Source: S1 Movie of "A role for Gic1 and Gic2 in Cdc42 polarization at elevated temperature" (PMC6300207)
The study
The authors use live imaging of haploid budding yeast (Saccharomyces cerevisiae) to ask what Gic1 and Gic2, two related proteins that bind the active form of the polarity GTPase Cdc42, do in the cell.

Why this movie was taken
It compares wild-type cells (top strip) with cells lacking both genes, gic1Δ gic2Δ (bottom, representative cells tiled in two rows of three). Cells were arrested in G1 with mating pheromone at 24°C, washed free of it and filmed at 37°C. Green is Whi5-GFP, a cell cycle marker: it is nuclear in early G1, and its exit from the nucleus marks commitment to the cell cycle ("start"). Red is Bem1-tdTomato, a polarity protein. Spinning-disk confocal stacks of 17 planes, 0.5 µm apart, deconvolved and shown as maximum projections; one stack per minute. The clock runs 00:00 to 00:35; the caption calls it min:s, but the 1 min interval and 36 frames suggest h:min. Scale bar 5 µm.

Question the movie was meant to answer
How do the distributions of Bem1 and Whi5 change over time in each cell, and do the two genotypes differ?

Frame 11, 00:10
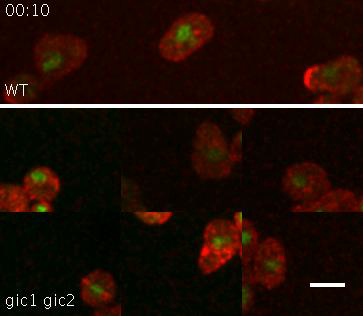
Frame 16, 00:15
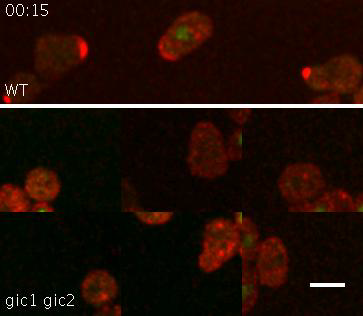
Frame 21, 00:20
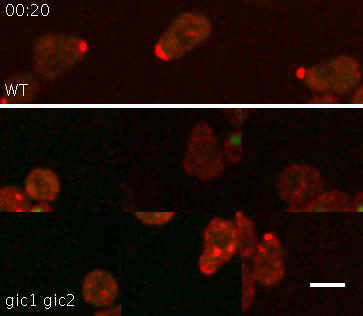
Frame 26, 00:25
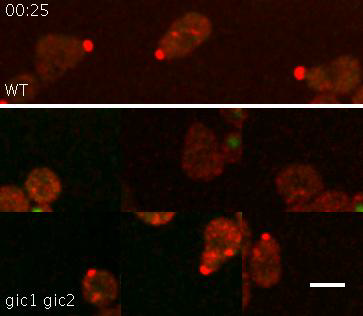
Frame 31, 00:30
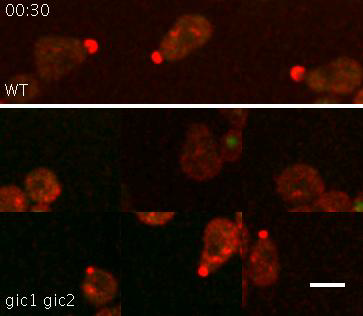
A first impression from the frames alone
A long wait, then an abrupt Bem1 rise: the missing step may be nucleation, not growth. Frames: the lower-right mutant has almost no site for about seven minutes after half Whi5 exit, then goes from a faint end arc at 00:18 to a compact bright patch at 00:19, a rise about as fast as in wild type. Inference: without Gic1 and Gic2 the positive feedback can still run, but a cluster rarely crosses the threshold that starts it. That predicts scattered waiting times with normal rise times, rather than uniformly slow growth.

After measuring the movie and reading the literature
Late polarity patch, then ordinary growth, without Gics
In 5 of 5 scorable yeast cells lacking Gic1 and Gic2 that did polarize, the patch began later after cell cycle commitment than in most or all of 7 wild-type cells but then first grew at a similar speed; whether only the starting step is impaired is untested, and the highlighted cell's own wait is ordinary by the paper's wild-type timing.

When yeast commit to division, Bem1 and Cdc42 gather at one cortical site. The first reader saw a gic1Δ gic2Δ cell wait, then polarize abruptly, and proposed that Gics help a patch start rather than grow. The decisive tests (10 s imaging, unsaturated intensities, many cells, local recruitment) cannot be run on these files, so mechanism stays untested.

The event is real. In the lower-right mutant Whi5 is half exported at about 9.8 min. The tip stays near cytosol-like levels, creeps to 1.7 and 2.2 times, then reaches 3.8 at 00:19. Its 25-80% rise takes 2 min, against 3 min in left and middle wild type. In a measure that largely avoids clipping it takes 3 min against 1 and 2, so it is not faster than wild type and has a faint precursor.

Its wait is not remarkable. The paper's wild-type median is 7.5 min and its mutant median 13.5; this cell waits 5-9 min depending on definition. The displayed wild-type cells are early. Scoring differs, so the comparison is approximate.

Across movies, 5 of 5 scorable polarizing mutants start late: 4.8-19.1 min against -2.3 to 3.0 in 7 wild-type cells (P=0.0025). Using the 25% point the ranges just overlap (P=0.005). Early rise is similar: 2-4 against 1-4 min (P=0.27), and peak 25-80% rise also overlaps (P=0.40). That agrees with the reader's split. Three results go against a pure starting defect. Integrated signal is slow in 2 of 5 mutants, both GFP-Cdc42 (8 and 11 min against 1-4; P=0.13), though bud growth inflates it. In 1 of 5, Bem1 foci exist for about ten minutes without taking over before another site appears and wins. And about half the shown mutants never form a stable patch, so their growth is unknown. Absence of a rise difference in 5 cells at 1 min sampling is weak evidence.

I also asked whether waiting fits one constant rate, using the published curve read by eye. The result changes with reading error and censoring (P from below 0.0001 to 0.65), so I draw nothing from it.

The paper reports late and failed polarization and normal progress to budding, and proposes feedback. It does not measure rise rate. Competing, vanishing Bem1 clusters are known in wild type, and Gics are proposed to stabilise Cdc42-GTP on the membrane. My preferred reading is feedback working near its limit, affecting starting and holding a site; a selective starting defect remains open at about 30%. What is new is only the small onset-versus-rise comparison.

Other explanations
(1) Selective nucleation defect with normal growth (the reader's idea), about 30%. FOR: delay separates genotypes (P=0.0025) while early rise does not (P=0.27), n=5 against 7; waits are scattered (4.8-19.1 min). AGAINST: 1 of 5 cells (m4) shows foci that start but do not win; 2 of 5 have slow integrated rise; absence of a rise difference is weak at this n and sampling. A test of constant-rate waiting on the paper's cumulative curve, read by eye, was indecisive: it rejects a constant rate if read as 38 to 42.5% with no censoring (about 14 expected, 3 seen), but P runs up to 0.65 with reading error and censoring. I do not use it.
(2) Delayed or weaker upstream signal (e.g. CDK to polarity, heat stress), then normal feedback, about 15%; also predicts late onset and normal rise; not distinguishable here. 
(3) Mixed cells: spontaneous suppressors, cell size, remnant pheromone tip, about 10%; not testable. 
(4) For m6 alone, ordinary variation, not exclusive with the above: its 5-9 min wait is near the paper's WT median of 7.5 and below the mutant median of 13.5, though Whi5 and patch scoring differ. The movie's WT cells are early by my measure (S1: -0.6 and -1.3 min), which exaggerates the contrast. 
(5) Display clipping or sampling creates all abruptness: contributes, but a clip-reduced measure still gives 3 min; unlikely alone.

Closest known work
Nearest opened: PMC6300207 (source), same strains; reports late and failed polarization and suggests positive feedback; no rise rates. PMC4728132 (opened at passages): wild-type Bem1/Cdc42 clusters may form at several sites, grow, then compete, usually resolving in 1-2 min, and early clusters may vanish even alone; averaged Bem1 rise curves are given; slow-exchange mutants lengthen both growth and competition. Same probes and behaviour as m4; no gic mutant kinetics in the passages read. PMC7328677 (review, opened at passages): cites Kang et al. 2018, Gic1/2 acting with Rsr1 before Start and stabilising Cdc42-GTP on the membrane; Kang et al. itself not found in the searches. PMC5536948 (opened at passages): optogenetic Cdc24/Bem1 recruitment triggers self-sustaining Cdc42 activity. PMC5864077 and PMC11352540, opened at passages: thresholds and bistability in models or pheromone response, no Gic data seen. PMC6449940: abstract only. Left as new: only the per-cell comparison of onset with rise, in 5 mutants and 7 WT.

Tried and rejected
Constant-hazard test on the published curve: looked decisive (P about 5e-5) but fails a sensitivity check for reading error and censoring (P up to 0.65); withdrawn. Sigmoid fits: width undetermined for one-step rises and failed in S1 WTR, S3 WT1, S3 WT3 (integrated) and S3 sup3; they gave 6-13 min for the two S2 mutants, 0.1-2.5 for S2 WT, but the longer windows include bud growth. First crossing code took late bud signal as plateau and crashed; not used. Whole-cell threshold and CV measures are dominated by cortical specks in bright mutants. S1 WTR (cap from 00:00) and S3 WT1 (wandering early cap) excluded from WT. S3 sup3 integrated rise of 12 min is bud growth (peak 2 min). Of the 5 mutant rises by peak 25-80%, 2, 2, 3, 5, 3 min against WT 3, 3, 1, 4, 1, 2, 2 (P=0.40).

